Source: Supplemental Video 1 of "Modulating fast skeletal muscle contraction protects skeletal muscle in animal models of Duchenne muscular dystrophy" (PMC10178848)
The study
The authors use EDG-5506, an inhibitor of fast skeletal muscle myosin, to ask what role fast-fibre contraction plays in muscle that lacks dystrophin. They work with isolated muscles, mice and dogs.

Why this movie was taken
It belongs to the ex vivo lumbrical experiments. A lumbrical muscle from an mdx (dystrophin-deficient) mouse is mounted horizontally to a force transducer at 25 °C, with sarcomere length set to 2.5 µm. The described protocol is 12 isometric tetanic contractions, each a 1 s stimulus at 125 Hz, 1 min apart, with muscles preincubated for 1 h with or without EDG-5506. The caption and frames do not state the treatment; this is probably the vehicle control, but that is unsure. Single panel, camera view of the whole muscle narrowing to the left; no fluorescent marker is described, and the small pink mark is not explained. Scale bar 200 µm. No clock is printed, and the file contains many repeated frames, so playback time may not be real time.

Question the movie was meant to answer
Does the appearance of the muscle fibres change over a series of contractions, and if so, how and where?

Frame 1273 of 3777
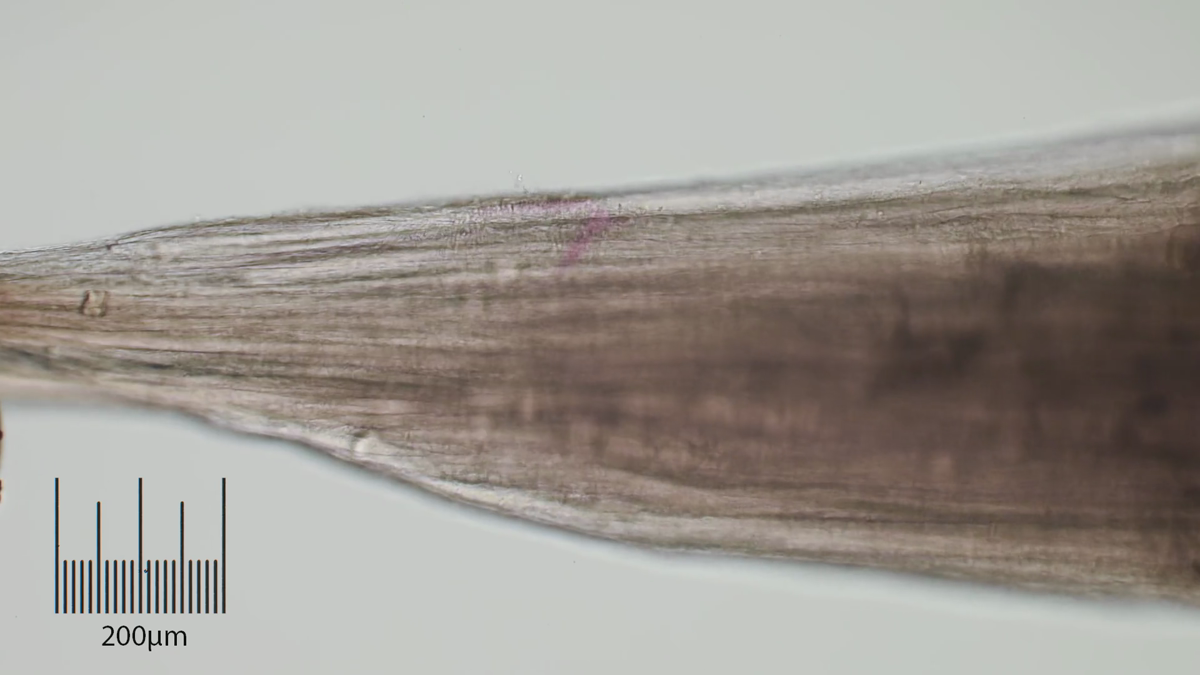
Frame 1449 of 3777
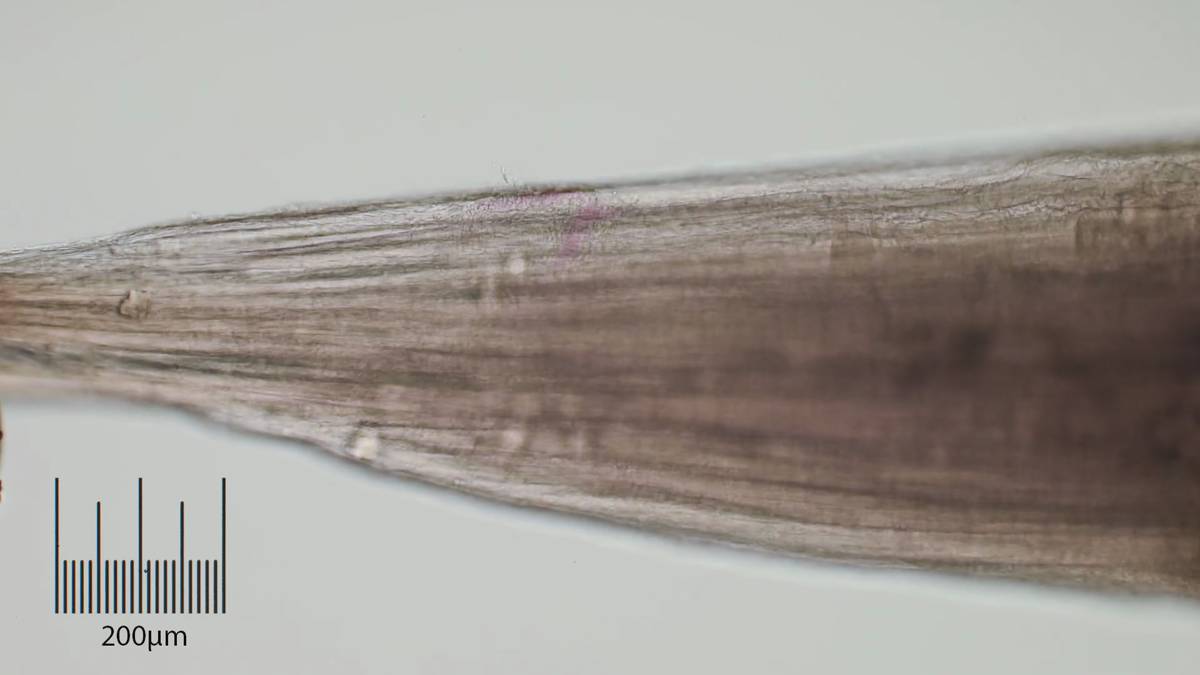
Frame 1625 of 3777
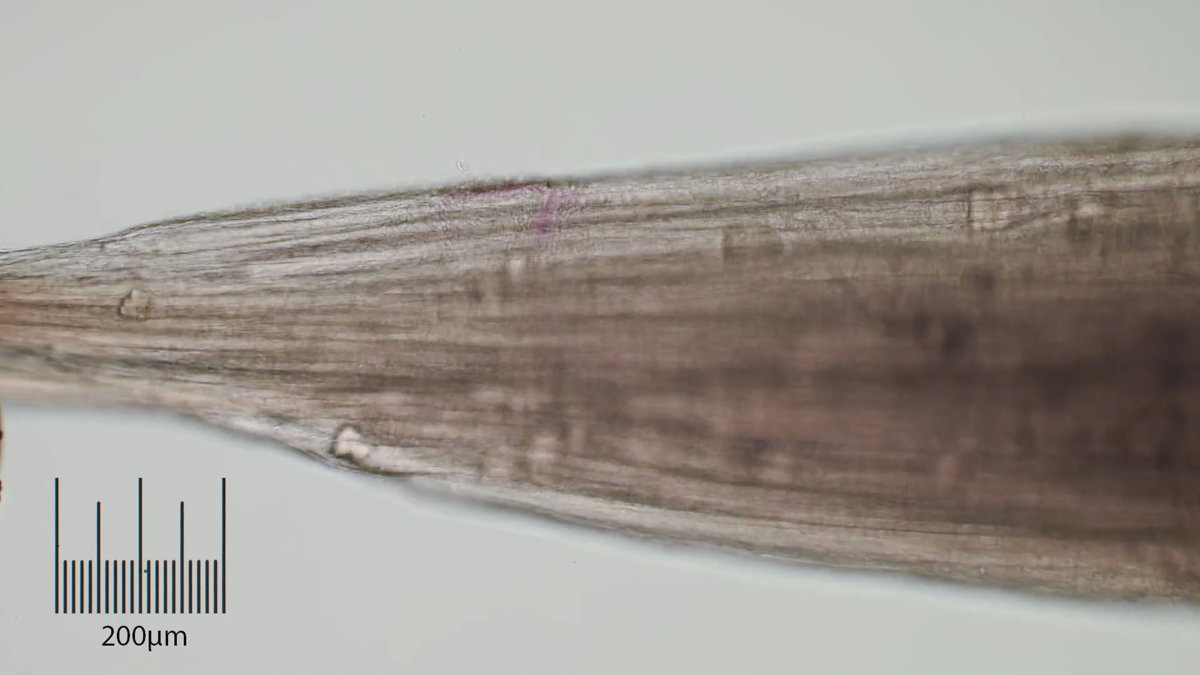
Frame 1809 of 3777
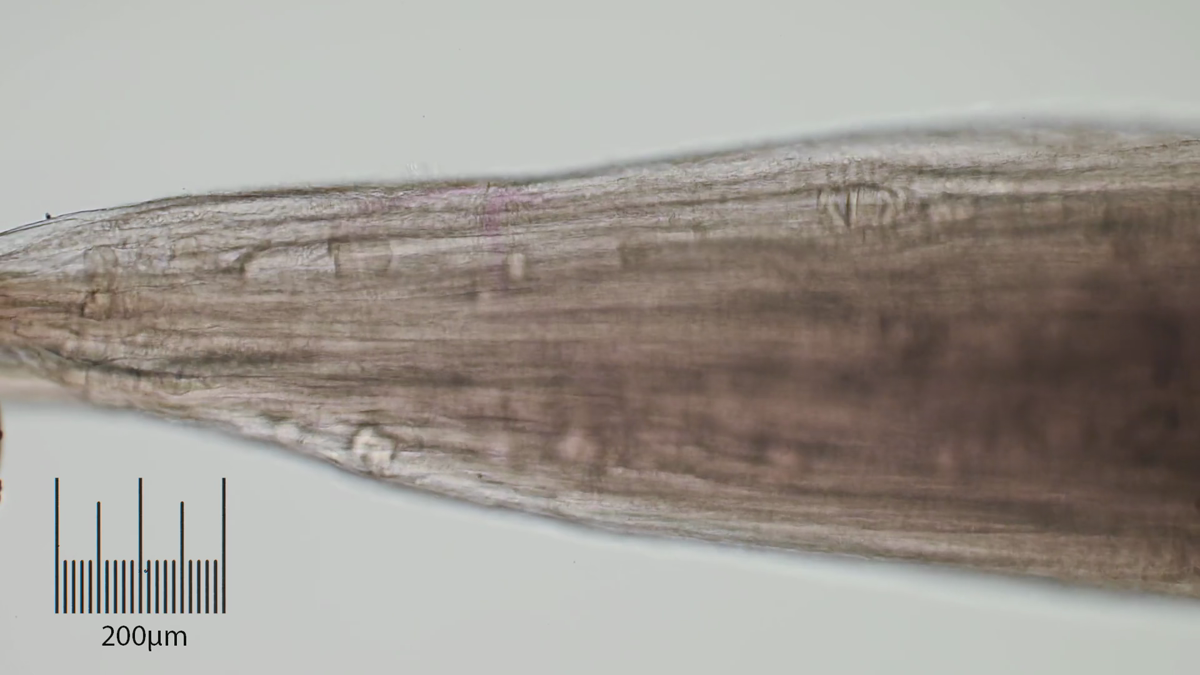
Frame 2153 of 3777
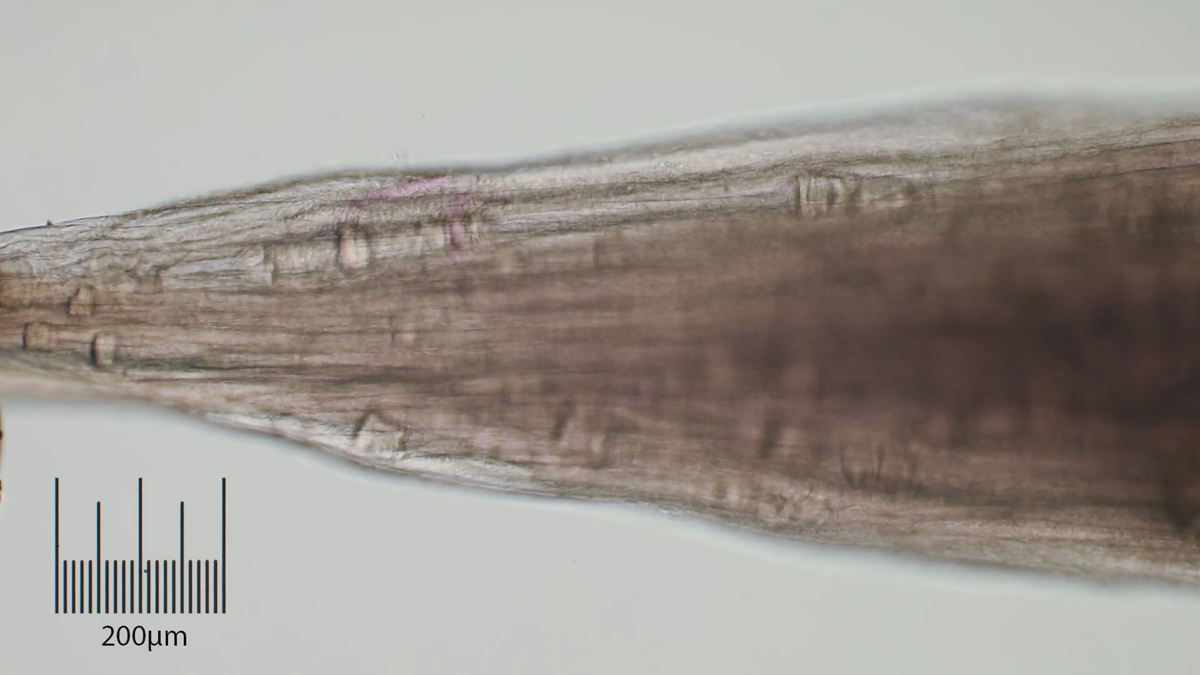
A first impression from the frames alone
The largest fibre retractions happen at rest, as slowing creeps of similar duration plus sudden spurts. The stimuli come about every 180 frames, yet most travel occurs between them. Decelerating creeps follow contractions for roughly 100-150 frames (1086-1205, 2171-2276, 3081-3235). Abrupt spurts occur well away from a stimulus (1681-1793, and a jump of about 110 µm near 3396). Tetanic cross-bridge force ends with calcium reuptake, so it cannot directly drive this movement. The similar slowing in different layers suggests one shared process, either calcium-driven contracture of stumps or viscoelastic recoil. The spurts suggest that residual links give way under stored tension. The timing is seen; the driver is inferred. If so, much of the visible structural failure after a tetanus is delayed.

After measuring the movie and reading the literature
Dystrophic fibres keep tearing between contractions
In one muscle lacking dystrophin, torn and clotted pieces of fibre keep sliding, slowly or in sudden jumps, for tens of seconds after a stimulus, while two companion muscles that form no clots move much less.

What drives the movement is untested here: no force, calcium or stimulus record accompanies the film, and calcium removal or late myosin inhibition cannot be tried. Two parts of the claim came out against it. Rest is the larger share of travel in only 11 of 20 intervals by median and 7 of 20 by upper tail, with an imperfect measure, and in 6 of 19 intervals of a clot-free muscle too. The slowing is not shared: tracked time constants are 26, 20 and 13 s.

What remains is real. When a dystrophin-deficient lumbrical contracts repeatedly, fibres come apart and their contents bunch into clots. Twenty whole-field jolts recur about every 180 frames, as in both other movies; at one per minute, a frame is about a third of a second.

Movement at rest is seen in 5 of 5 features examined, though all were chosen in the suggested windows. A pink mark drifts 92 µm after stimulus 1086, a mid-belly clot 96 µm, a lower clot about 84 µm. Between 1632 and 1793, without a stimulus, a block in the upper taper travels about 435 µm in three bursts; a separate clot moves 105 µm and jumps with two of them. Another clot jumps about 98 µm at 3389-3396, judged by eye. No stimulus-sized jolt occurs at these times. Resting path is 7.6-39 µm per interval here against 2.7-4.8 µm in the clot-free movies, but it is already raised before obvious clots.

The first reader assumed cross-bridge force ends with the tetanus. In injured mdx fibres it need not: the paper plots raised calcium and force between contractions (Fig. 3E,F), and its vehicle trace shows both stepping up, with decay inside each interval (Supplemental Fig. 3C). Lasting calcium-driven contracture is therefore the best guess, about 70%. Passive recoil remains a serious rival: Video 2 creeps too, and well-fitted time constants overlap (4.6-9.9 s against 6.1-13.2 s).

The idea is not new. The source states that calcium drives destructive hypercontraction and clotting. Claflin and Brooks, both authors here, published direct observation of failing mdx fibres in 2008 (citation; paper not opened). As I recall its abstract, it describes contractile activity in quiescent periods that depends on external calcium; that recollection is untested. Possibly new is only the joint jumping of two clots, in 2 of 3 bursts of one interval in one muscle. I score this low.

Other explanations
1. Passive viscoelastic recoil or ordinary post-tetanic creep as main driver: about 20%. For: Video 2, without clots, also shows decaying creep (11 of 19 intervals fit well, 4.6-9.9 s), overlapping the good fits here (6.1-13.2 s, 5 of 20). Against: smaller amplitude there, and it does not predict sustained clotting or acceleration 16 s or more after a stimulus.
2. Failure of shared links under stored tension, as trigger of the spurts; compatible with either driver. For: two separate clots jump together in 2 of 3 bursts. Against: the third burst is not shared, and renewed local contracture would look the same.
3. Extra stimuli, mount movement or splices at the spurts: under 5%. Against: no stimulus-sized whole-field peak at 1681-1793 or 3396; the rest of the tissue does not jump as a whole. A stimulus record to settle it is missing.

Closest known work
Nearest paper opened: the source, PMC10178848. Same: clots from retracted fibres, raised calcium and force between contractions, attributed to calcium. Left as new: only tracked resting displacements and the spurts.
Nearest known result, not opened: Claflin & Brooks 2008, Am J Physiol Cell Physiol 294:C651-C658, 'Direct observation of failing fibers in muscles of dystrophic mice' (citation checked in PMC9856740; not returned by my PMC searches). From memory, its abstract reports destructive contractile activity in mdx lumbricals in quiescent periods after mechanical stress, with separation and clotting of myoplasm, absent without external calcium. If so, it covers phenomenon and mechanism; it is probably the source's ref 31 (list not seen).
PMC9856740 (opened at search words): cites it; passages found do not discuss retraction at rest.
PMC10499977 (only abstract passage seen): toxin hypercontraction attributed to calcium influx.
PMC6995146: no match for the search words.

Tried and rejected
A check ran out of memory and was rerun. First template tracks had wrong start points and were discarded. The lower-clot track over 3361-3480 in a check slipped; the visual reading is used. A common time constant was tested and not supported. Across-stimulus flow is unreliable at large jumps (some 95th percentiles above 180 µm, also in clot-free Video 3). Eight searches did not return Claflin & Brooks 2008. Only every seventh frame was available, so spurt speeds are lower bounds. Video 3 output was cut off after 12 intervals.

